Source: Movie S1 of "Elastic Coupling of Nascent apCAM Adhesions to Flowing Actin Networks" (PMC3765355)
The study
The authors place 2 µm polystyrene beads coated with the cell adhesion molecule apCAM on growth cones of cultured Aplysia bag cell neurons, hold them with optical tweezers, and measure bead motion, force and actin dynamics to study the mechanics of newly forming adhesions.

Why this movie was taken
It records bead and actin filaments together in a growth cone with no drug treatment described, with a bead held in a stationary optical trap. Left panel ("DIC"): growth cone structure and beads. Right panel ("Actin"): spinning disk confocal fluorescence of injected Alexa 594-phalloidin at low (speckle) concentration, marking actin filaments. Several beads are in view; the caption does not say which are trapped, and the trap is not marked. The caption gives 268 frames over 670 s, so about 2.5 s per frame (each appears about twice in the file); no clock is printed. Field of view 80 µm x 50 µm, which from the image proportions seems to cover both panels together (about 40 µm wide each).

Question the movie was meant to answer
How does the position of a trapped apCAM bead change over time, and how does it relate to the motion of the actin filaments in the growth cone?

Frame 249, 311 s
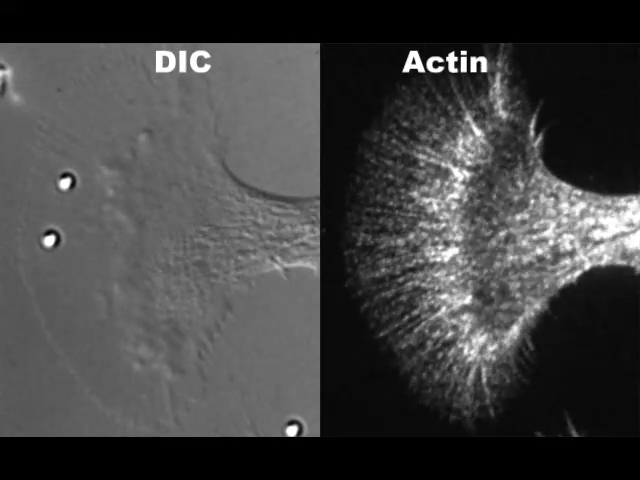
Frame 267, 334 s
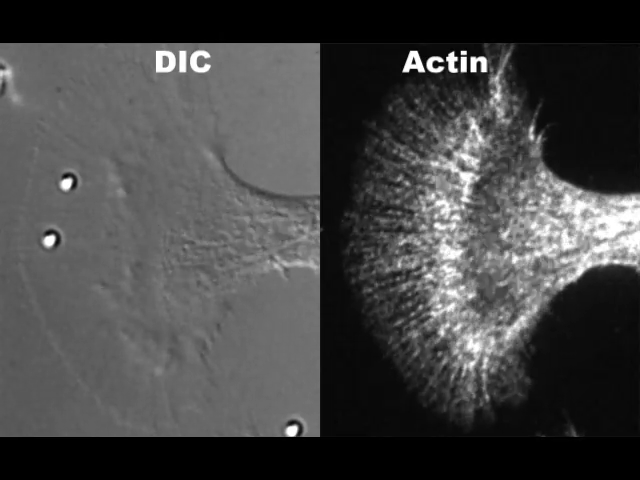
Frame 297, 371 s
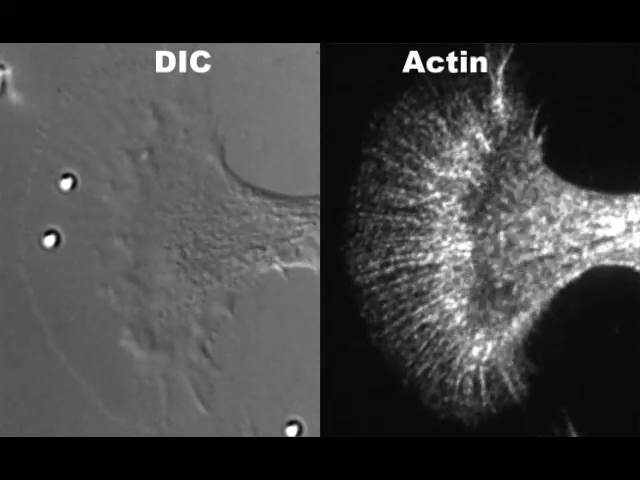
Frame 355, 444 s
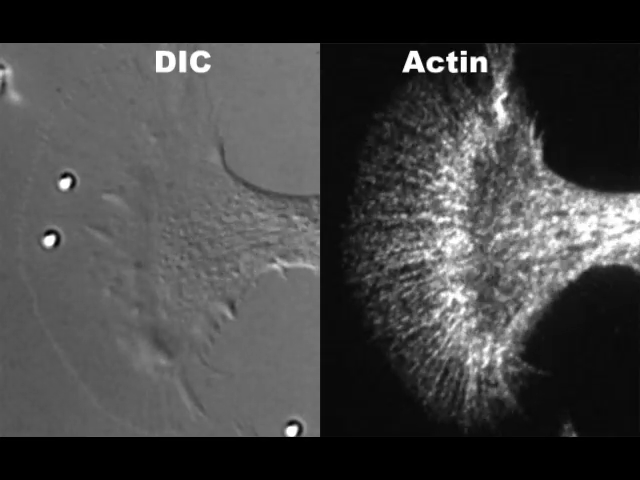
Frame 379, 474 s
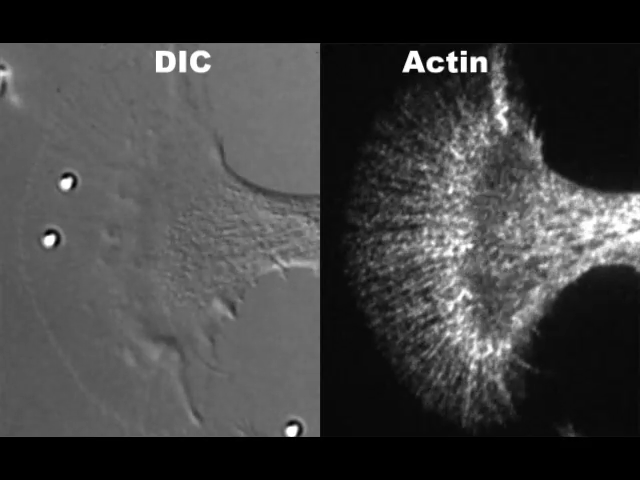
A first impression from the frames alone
Engagement starts like a switch: no rearward pulls for about 300 s, then one roughly every 15-20 s. Seen: actin flows at about 6 µm/min under the bead from the start. No rearward excursion is noted before about 303 s, then some 15-18 slides of 0.15-0.57 µm follow by 576 s, each returning to the same place. Flow speed does not visibly change at onset. Inference: the contact changed state near 303 s, for example by apCAM clustering, recruitment of a linker, or the bead coming into closer contact. A constant low binding probability would be unlikely to give none in 300 s and then about 15 in the next 273 s. The caption gives no trap or bead adjustment, so an experimental cause remains open.

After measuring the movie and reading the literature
A trapped bead's grip turns on late
A bead held on a nerve growth cone sat almost still for about five minutes over moving actin, then within about 20 seconds began to be tugged backwards every 10-15 seconds until it was pulled free, while a neighbouring bead on the same cell never started.

A growth cone pulls on its surroundings when surface adhesion molecules grip actin that is always flowing rearwards. Here an apCAM-coated bead is held in a fixed optical trap over that flow. Does its grip begin abruptly? What caused the change could not be tested: contact time, trap logs and bead height are not available.

In one of the two beads held on this cell, the observation stands. The upper bead is still to about 10 nm relative to its neighbour for almost five minutes, except when a refractile fold passes at 155-218 s. It creeps rearwards from 286 s and is first pulled beyond 100 nm at 306 s. Twenty-two pulls follow at a median interval of 12.5 s, steady in size and rate. Synthetic pulls show that events of 150 nm or more could not have been missed earlier: 0 before, 16 after. Pulls of 40-80 nm could have been. Actin flow is 0.101 µm/s just before and 0.100 just after.

The second bead shares the first one's jitter, so it is probably trapped too. It shows only two excursions above 60 nm and no pull train. That argues against a general loss of trap strength. Against a purely local cause, both beads jumped together by about 57 nm at 289 s and the lower bead's rest position shifted by about 25 nm, just before onset. This is too small to make the pulls, but a change in the upper trap alone remains possible.

The best reading is that this contact passed from no visible elastic grip to intermittent elastic grip (inference, about 65%). Clustering or linker recruitment is untested. 'Switch' is too strong: onset takes 15-20 s, and in Movie S6 one bead pulls and then falls silent for about 165 s. Of four beads in S6, one has a similar late onset (none, then 13 pulls from 110 s), one is pulled by 22 s, and none waits 300 s. In S5 pulling begins by 30 s. The paper shows beads can roll before they move, so earlier grip may be hidden.

Fig 1D plots this trace: nine break times match mine within 3 s, although the cell pictured above it looks different. The plot begins near 249 s and omits most of the silence. The text says beads couple rapidly, but also frames early adhesions as first uncoupled, then intermittently coupled. Escape waiting times are known for N-cadherin. This is one clear example of a known progression; what is left as new is the long, dated wait.

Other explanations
1) Trap or stage disturbance (about 20%). For: at 289 s both beads jump together (+57/+56 nm in x), one of only two shared jumps >35 nm before 303 s (the other at 171 s, in the fold period); the lower bead's y rest position also steps ~25-28 nm (p=4e-6; 99th percentile of such steps before 590 s). Against: far smaller than the pulls, the lower bead did not start pulling, and no scatter or image-shape step follows. A change in the upper trap alone cannot be excluded.
2) The fold primed the contact (about 10%). For: bead appearance is altered from ~175 s and returns to baseline near 290 s; actin behind the bead is raised 170-350 s. Against: n=1 and ~85 s delay.
3) Weak or brief pulls or rolling existed earlier (about 45%; compatible with the main reading). For: 40-60 nm pulls would mostly be missed; the paper shows rolling before any translation (Fig S6A-B) and centroid tracking missing about half of breakages. Then strength changed, not first engagement.
4) Bead not in contact at 0 s (about 15%, overlaps 1). Against: unchanged image and disturbance as the fold passed, which may itself be optical.
5) Tracking or compression artefact (<2%).
6) Chance at constant rate (<1%).

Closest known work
Nearest: PMC3765355 (opened, source): same trace, same pulls, same two-stage idea. Left as new: only the ~300 s quiet period in this bead, the dated onset without flow change, and the neighbour that did not start.
PMC6946565 (opened passages): N-cadherin beads trapped 2 min on growth cones; time to escape and escape probability (70% vs 8% Fc) measured. Same waiting-time idea; different ligand, and no pull-train onset in the passages read.
PMC3556026 (opened passages): force builds over minutes on trapped integrin-ligand beads; gradual rather than an onset of pulls.
PMC5299216 (opened passages): cites a bead first Brownian, then engaged and transported; poly-lysine beads bind within ~10 s.
PMC4493769 (opened passages): review of unbound, bound and clutching stages.
Suter et al 1998 (apCAM latency) not opened; a lead only.

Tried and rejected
Hidden pulls >=150 nm before onset: rejected by injection test; 40-80 nm pulls cannot be rejected. My first statement that nothing >=40 nm could be there was too strong. Flow change: none, after replacing the pixel-locked estimate. General trap weakening: lower-bead scatter unchanged. Height/focus: no step in image shape, uncalibrated. Compression as the source of shared jitter: rejected. The stuck corner bead is a weak reference: a third of its steps are zero and its y correlation with the upper bead is negative (-0.56). Growth in pull size or rate: none. Actin build-up at the bead at onset: not seen. Variance drop before pulls: not seen. S6 drift reference: failed. A lower-bead y step of 35-39 nm at 602-612 s is unexplained.

